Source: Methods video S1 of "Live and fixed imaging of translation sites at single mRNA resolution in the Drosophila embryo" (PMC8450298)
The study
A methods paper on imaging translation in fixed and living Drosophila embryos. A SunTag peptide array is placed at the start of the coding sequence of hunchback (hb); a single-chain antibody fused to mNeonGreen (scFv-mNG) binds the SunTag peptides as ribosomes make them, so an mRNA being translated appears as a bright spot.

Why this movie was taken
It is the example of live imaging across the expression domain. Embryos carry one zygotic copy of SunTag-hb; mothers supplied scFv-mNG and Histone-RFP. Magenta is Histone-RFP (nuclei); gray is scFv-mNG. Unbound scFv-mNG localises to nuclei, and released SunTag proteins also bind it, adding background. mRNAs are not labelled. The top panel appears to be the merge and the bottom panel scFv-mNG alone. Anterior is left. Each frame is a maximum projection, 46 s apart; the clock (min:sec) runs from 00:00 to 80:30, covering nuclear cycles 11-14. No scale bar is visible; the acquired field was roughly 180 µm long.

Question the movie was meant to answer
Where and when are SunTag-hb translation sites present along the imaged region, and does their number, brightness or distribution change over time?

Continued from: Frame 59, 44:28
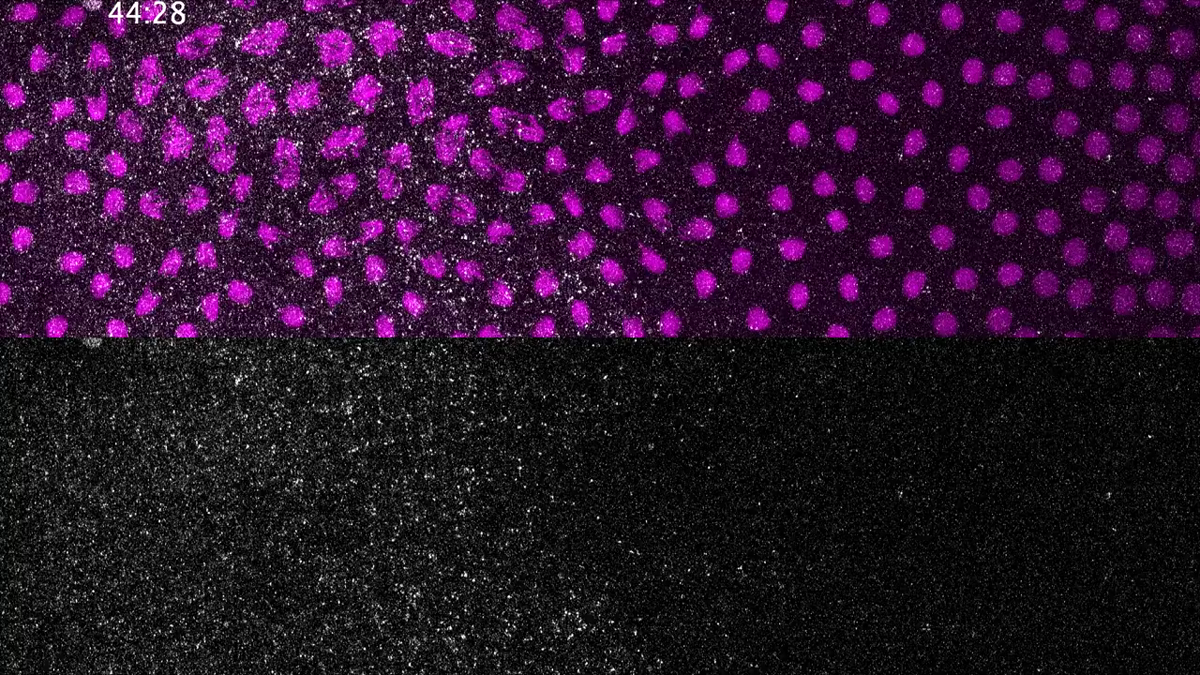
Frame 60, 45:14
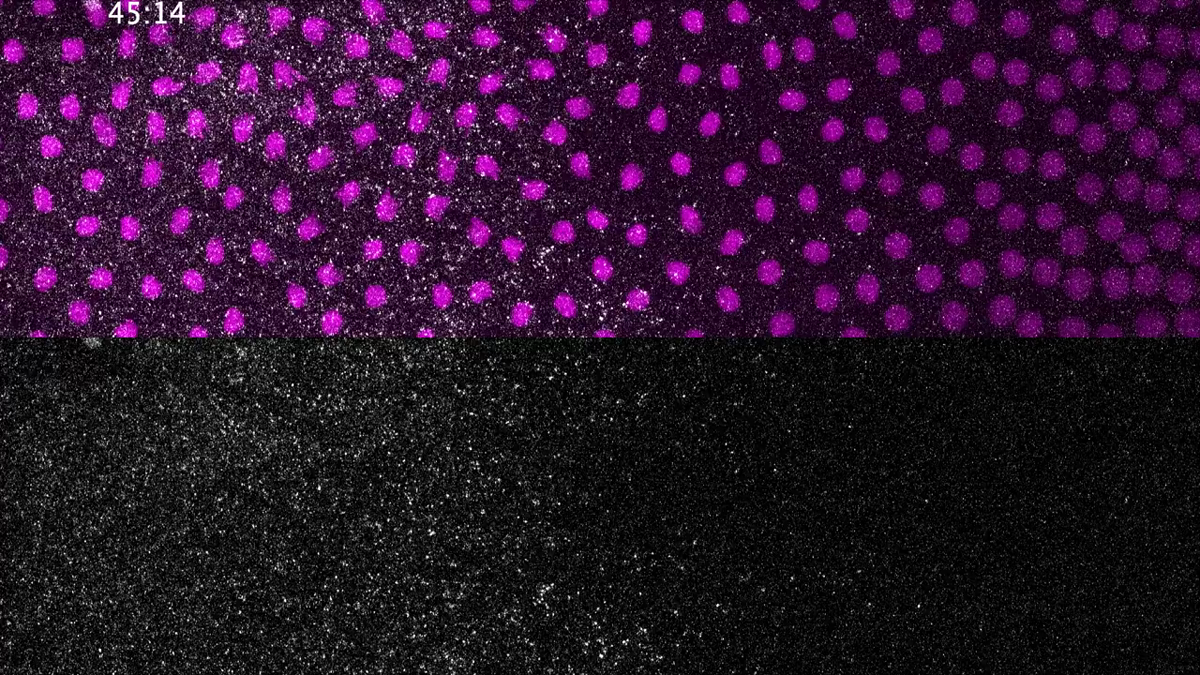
The syncytium completes chromosome separation across the whole region, so every nucleus here is now a cycle 14 daughter. The hollow and paired figures left in the anterior patch at 44:28 have resolved within 46 s into discrete, compact chromatin masses. Some still trail tails, so they are probably in late anaphase or telophase. Recovery remains graded: posterior daughters keep swelling and paling as their chromatin decondenses, yet none clearly refills with scFv-mNG.

The dividing patch pushes its neighbours in both directions: anteriormost nuclei move roughly 4 µm anteriorly, while those from mid-field toward the posterior move roughly 3-5 µm posteriorly. Nuclei at the posterior edge have almost stopped, so those behind the front pack closer together without another division. Elongating spindles probably do the pushing, though neither microtubules nor flow is labelled.

The hb translation pattern barely changes. The anterior haze, its edge near mid-field and the bright cluster near that edge all persist, with no new wave around the oldest daughters. Those lie outside the hb domain, so their recovery predicts no spots; the test is the younger anterior nuclei, which are still condensed.

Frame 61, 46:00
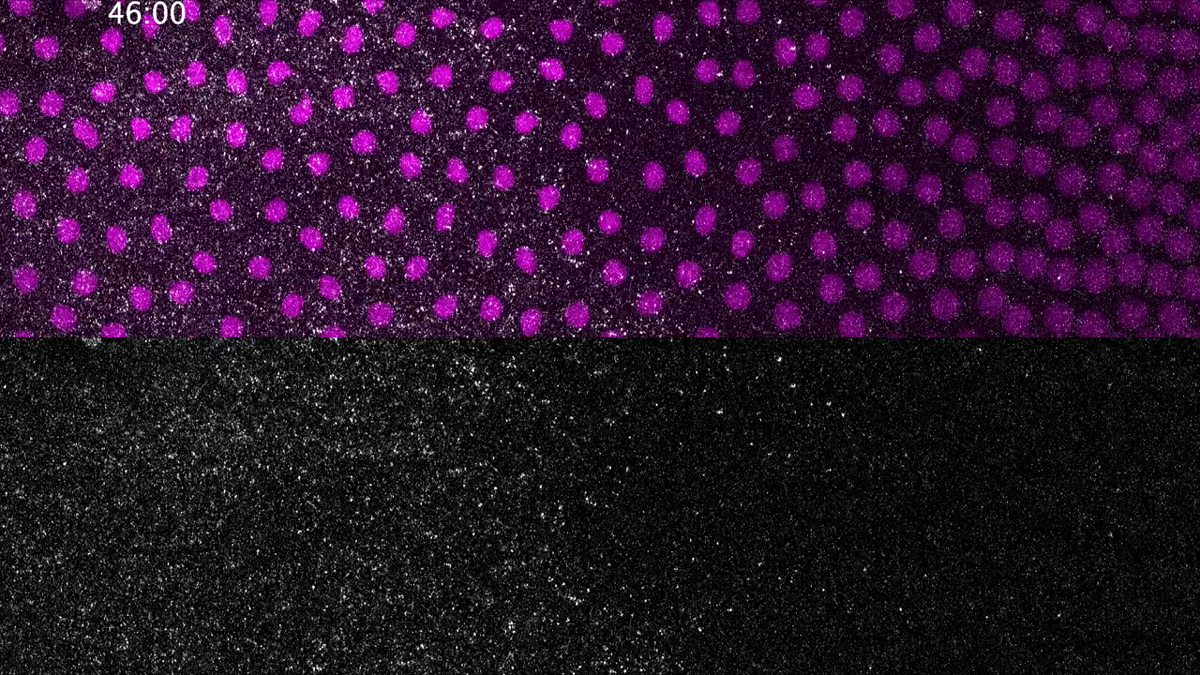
The anterior nuclei pass from late anaphase or telophase into early cycle 14 interphase. Most have lost their trailing chromatin tails and rounded up within 46 s, as expected when chromosome arms retract and nuclear envelopes re-form, although one tailed straggler remains. Recovery runs inward from both ends: daughters at the anterior edge are already larger and paler, while the late-dividing ones between there and mid-field remain compact. None clearly refills with scFv-mNG.

The syncytial layer keeps spreading away from the late-dividing patch. Anteriormost nuclei move roughly 3 µm anteriorly and mid-field nuclei roughly 2 µm posteriorly, about half a nuclear diameter, while nuclei at the posterior edge have already turned back and move roughly 2 µm anteriorly. The two streams meet and crowd the posterior nuclei further. The large bright body at the anterior edge stays put, and nuclei move in opposite directions, so this is not stage drift. The outward push probably reflects late spindle elongation, and the return cortical flow or elastic recoil.

No new translation wave appears. The anterior haze and its edge near mid-field persist, but the bright cluster there looks looser, and slightly more spots lie just beyond mid-field. Flow may be dispersing polysomes in that direction, since nuclei there have been carried posteriorly too.

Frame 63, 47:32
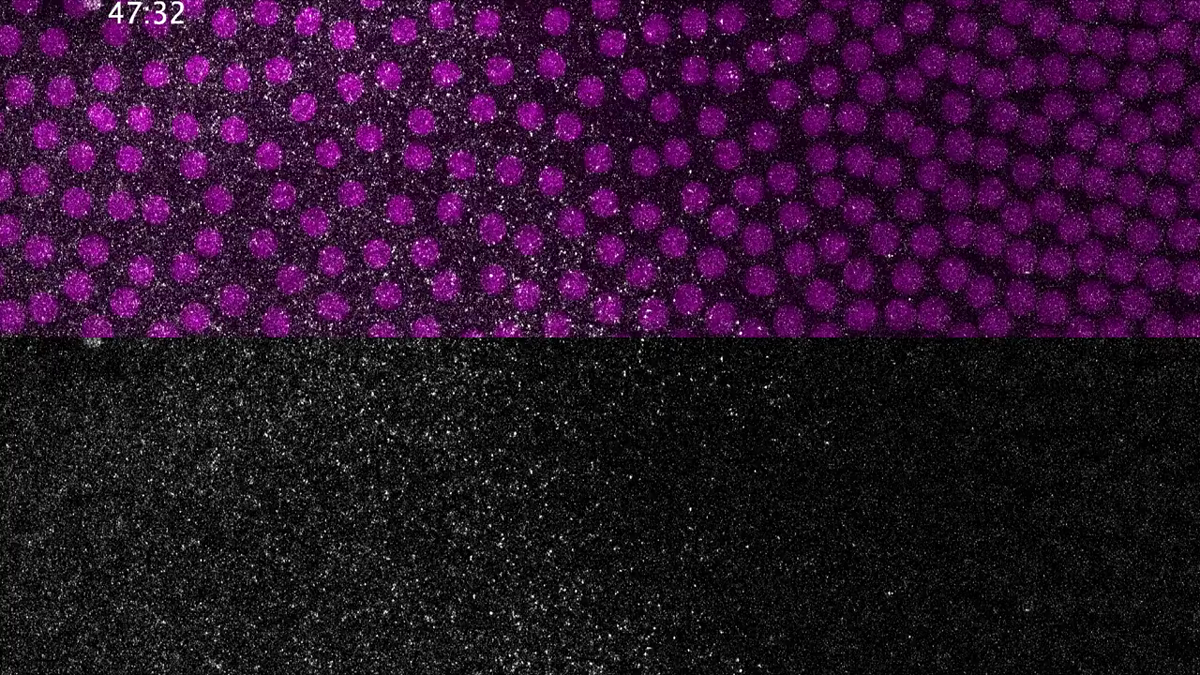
The anterior nuclei recover from mitosis and settle into early cycle 14. Their compact chromatin decondenses into larger, rounder, more even Histone-RFP discs, and the last tailed straggler rounds up, so the gap with the older posterior daughters narrows.

The recoil of the nuclear layer spreads from the posterior edge toward the late-dividing patch. By 46:46 posterior nuclei have moved roughly 2-3 µm anteriorly while anterior and mid-field ones barely move. By 47:32 nuclei just posterior to mid-field have joined them, the posterior ones have moved roughly 3 µm more, and anteriormost nuclei now move posteriorly. This convergence on the sparse late-dividing patch fits cortical flow or elastic recoil once spindle pushing ends.

scFv-mNG is starting to refill posterior nuclei, only slightly brighter than their cytoplasm by 47:32. Bright spots near the hb boundary remain numerous and distinct. More now lie just beyond mid-field than at 44:28, and they have not retreated with the recoiling nuclei, so new or strengthened translation there is possible as well as transport. No new wave is clear around anterior nuclei, which is expected so soon after division, before new mRNAs could be made, exported and loaded with ribosomes.

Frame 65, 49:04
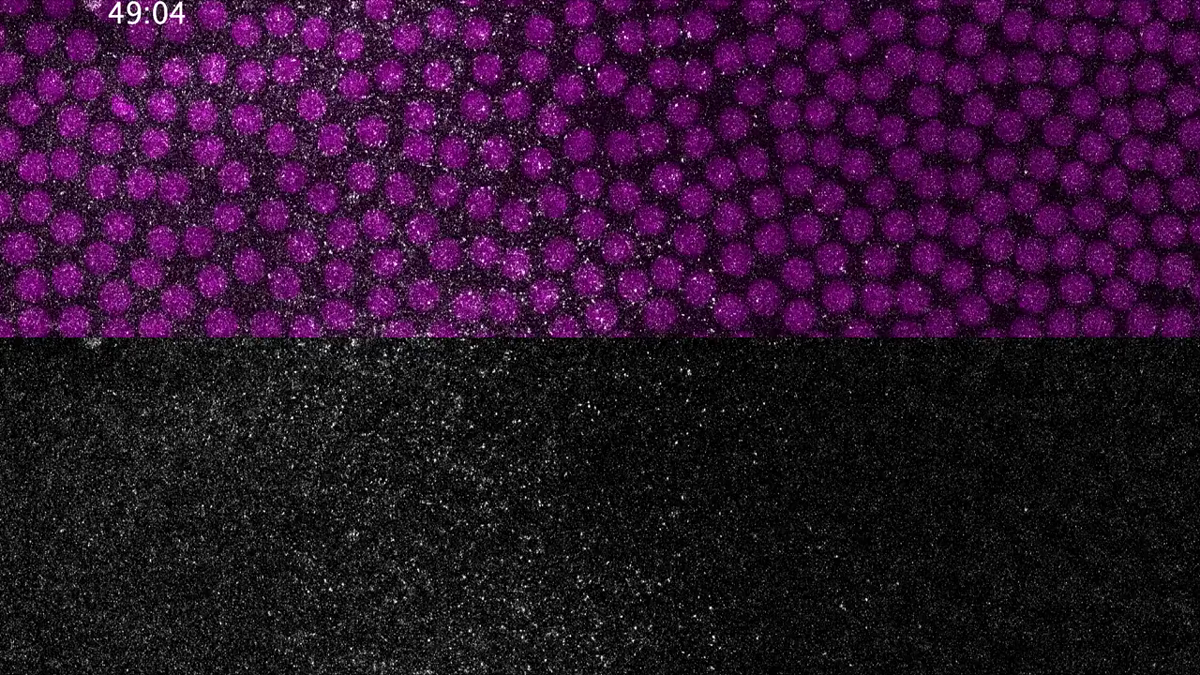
The anterior nuclei move further into cycle 14 interphase and even out their spacing. Their chromatin keeps decondensing as the nuclei swell. Anterior nuclei drift posteriorly while mid-field ones move the other way, so the sparse late-dividing patch fills without division. This continued convergence fits cortical relaxation after mitosis. One anterior nucleus stays small, oval and bright while its neighbours swell; its division was probably defective, and in other work such nuclei often sink out of the surface layer.

No anterior translation burst is evident about four minutes after the daughters separated, although new spots had appeared by the equivalent time in cycle 13. In other work, Bicoid-driven hb transcription starts at once in cycle 14 but falls to half by about 5 min and to background by about 8 min (PMC3639989), so little new mRNA may follow. Slower loading, or SunTag protein hiding dim polysomes, could also contribute. Anteriormost bright spots are in fact fading quickly, while those just beyond mid-field hold their increased number, so the brightest spots increasingly mark the posterior part of the hb domain. That could mean translation persists best there, or simply that more probe is free.

Posterior nuclei have regained a modest scFv-mNG fill, about 1.5 times their cytoplasm at the posterior edge, so import has resumed there.

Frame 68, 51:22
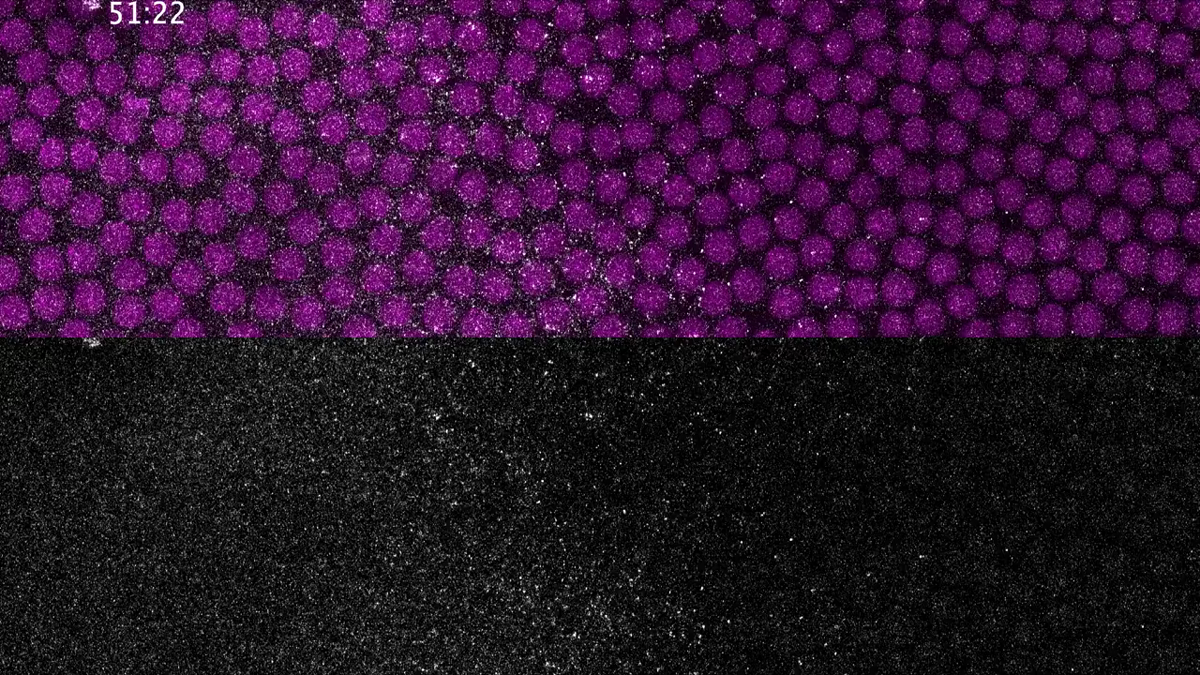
The hb domain's brightest translation signal contracts toward its posterior edge while nuclei settle into cycle 14. At 49:04 bright scFv-mNG spots were scattered widely through the anterior half. By 51:22 the anteriormost cytoplasm holds mainly a dimmer, finer haze, and distinct spots form a loose band straddling mid-field. Spots on its posterior side persist and lie two or three nuclear rows beyond the cycle 13 edge, so the band forms by loss from the anterior together with a slight posterior spread.

In related work comparing translation sites with labelled mRNAs, zygotic SunTag-hb translation declines from the anterior until a posterior band remains, so this may be its onset. In this movie, unlabelled mRNA loss or probe depletion remains possible. But mature hb mRNA in the primary domain is reported to stay fairly stable until 20-30 min into cycle 14 (PMC3639989), and this is only about 6 min in, so general mRNA loss is a weaker explanation. Depletion by accumulating finished protein alone does not readily explain why the anterior haze dims too; bleaching or protein turnover could contribute.

Anterior nuclei swell slightly and fill remaining gaps, making their spacing more even. The small bright nucleus turns irregular and lies against a neighbour, still at the surface, supporting a defective division. Posterior nuclei refill clearly with scFv-mNG, whereas anterior ones still match their haze.

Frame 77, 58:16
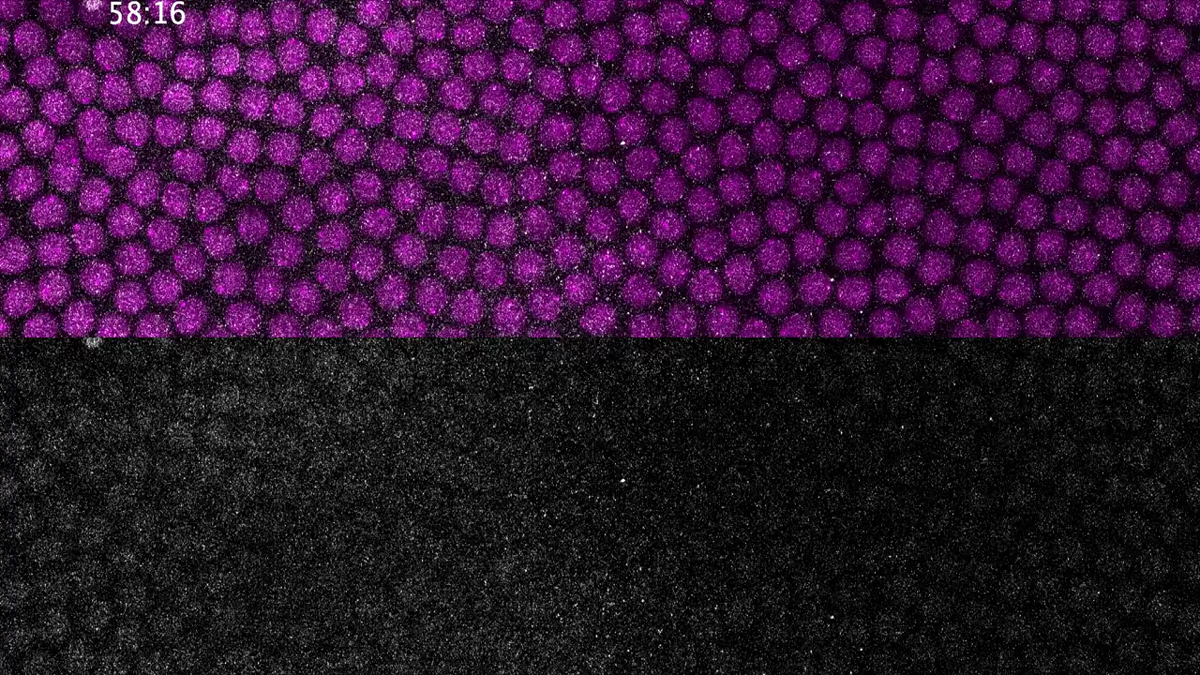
The hb domain loses most of its bright translation spots well into cycle 14 interphase, while nuclei regain scFv-mNG. The band straddling mid-field remains clear at 53:40, then thins and dims until only scattered spots remain at 58:16. So the posterior band is real but short-lived here: it outlasts anterior translation by only several minutes. No nuclei are dividing, so mitosis cannot explain the loss; translational repression, reduced ribosome loading, hb mRNA decay or bleaching could. Mature hb mRNA is reported to decay only after 20-30 min of cycle 14 (PMC3639989), and this is about 13 min in, which leans toward lower translation rather than mRNA loss.

Posterior nuclei refill visibly first. Anterior nuclei begin to stand out from their cytoplasm at about 53:40-55:12, and by 58:16 they are about twice as bright as it, whereas those nearer mid-field remain partly masked by haze. If this is free probe, the shortage is easing anteriorly, making the lack of spots there more convincing as translation loss. But Hunchback is a transcription factor, so imported SunTag-Hb carrying scFv-mNG could look the same.

Nuclei pack more evenly, except around the abnormal anterior site, where several now crowd together, probably a continuing effect of the failed division.

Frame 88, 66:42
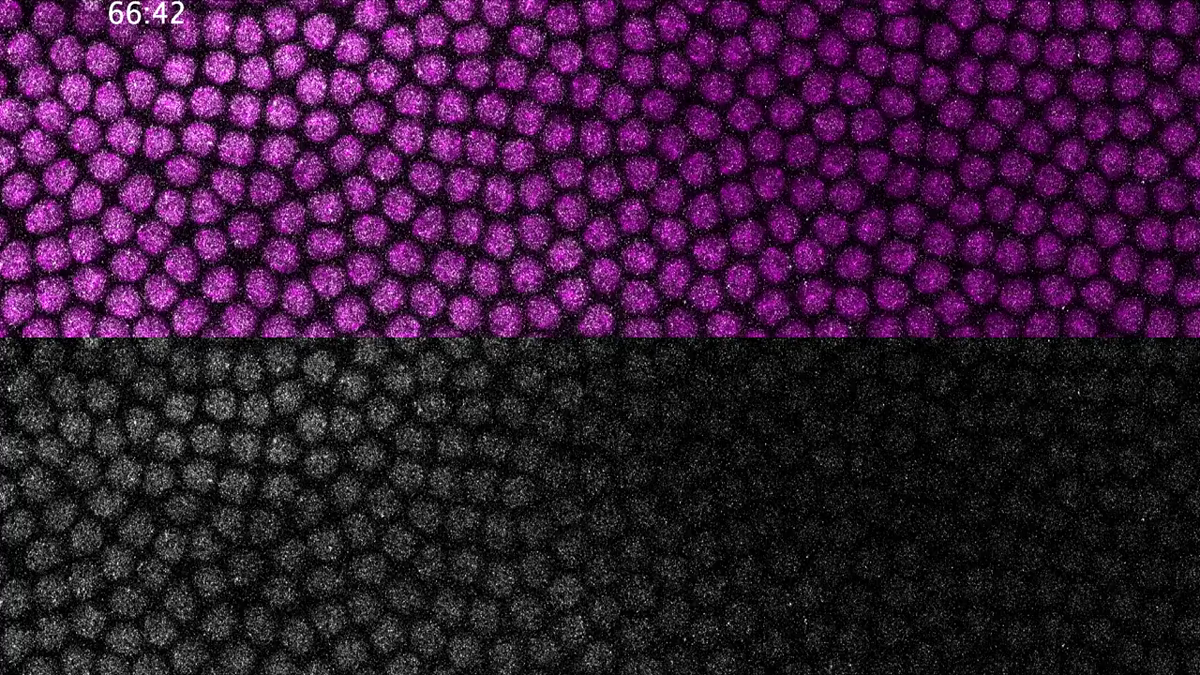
The anterior nuclei take up scFv-mNG, so the hb domain now appears as a field of bright nuclei. The uptake already under way at 58:16 nearly doubles the anterior nuclear signal by 66:42 and extends almost to mid-field by 65:10-66:42, where haze masked nuclei longest. Anterior nuclei now outshine posterior ones about threefold. Unbound probe filled nuclei along the whole region at the start, so it should not by itself make this step. This favours my second reading at 58:16: the nuclei are probably importing finished SunTag-Hb, each protein carrying several scFv-mNG.

The haze between nuclei clears only modestly meanwhile, mostly toward mid-field, so emptying the visible cytoplasm can hardly account for the whole gain. SunTag-Hb or probe may also arrive from deeper cytoplasm, or from translation too dim to see, although a projection exaggerates signal once it is concentrated in nuclei. With no mitosis interrupting, import can keep going.

Bright translation spots dwindle to a few scattered ones, and no posterior band is evident. Because nuclear Hb may still hold much of the probe, dim polysomes could be missed.

The irregular anterior nucleus is no longer distinguishable after about 61:20 and its neighbours space out, consistent with it sinking from the surface.

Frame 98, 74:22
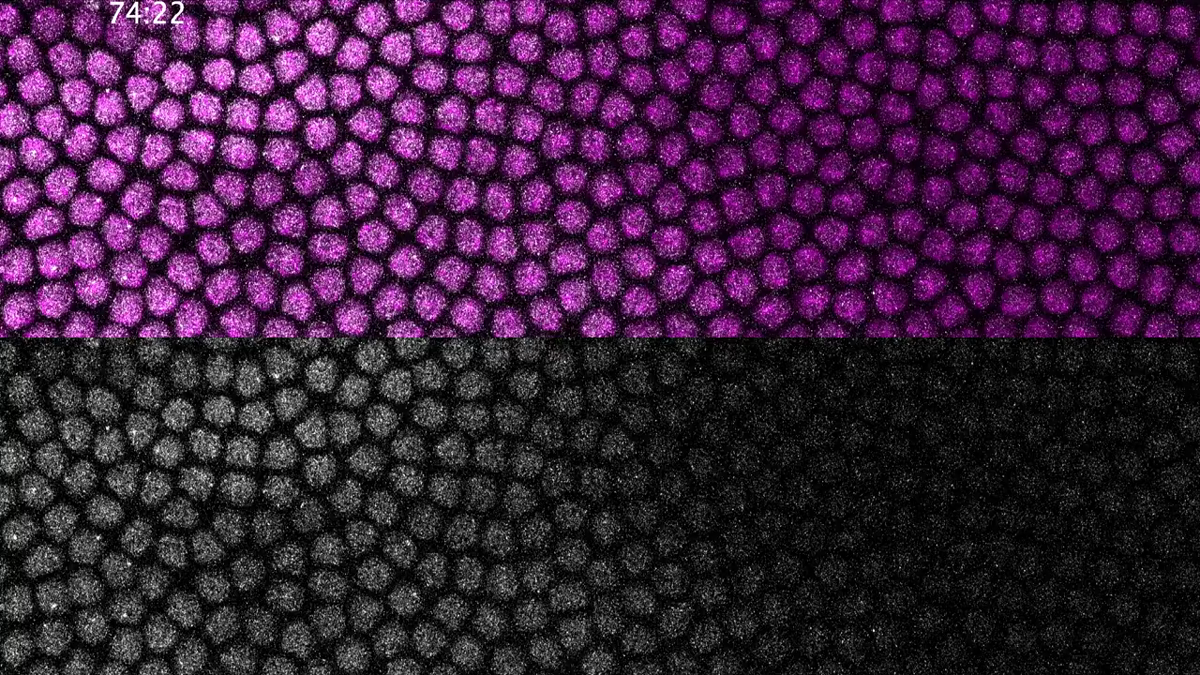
The anterior nuclei keep accumulating scFv-mNG as visible hb translation stays low. Their fill brightens gradually while the cytoplasm between them stays dark, and posterior nuclei remain faint. This gain probably reflects continued import and retention of SunTag-Hb made earlier, plus a trickle of new protein. More free probe binding Hb already inside nuclei could also contribute. Bleaching alone cannot produce a rise, and a general change in import or focus should have brightened posterior nuclei too.

The nuclear signal falls off over a few rows near mid-field, close to where the translation boundary stood through earlier cycles. The nuclei thus seem to keep a record of where hb was translated, after most polysomes have gone from view.

Only a few bright spots remain among the anterior nuclei, with no sustained increase and no posterior band. With the cytoplasmic haze gone, bright polysomes should be easier to see, so heavy translation has probably ended here, though dim sites could still escape detection. Nuclei remain decondensed and keep their spacing, consistent with the long cycle 14 interphase.

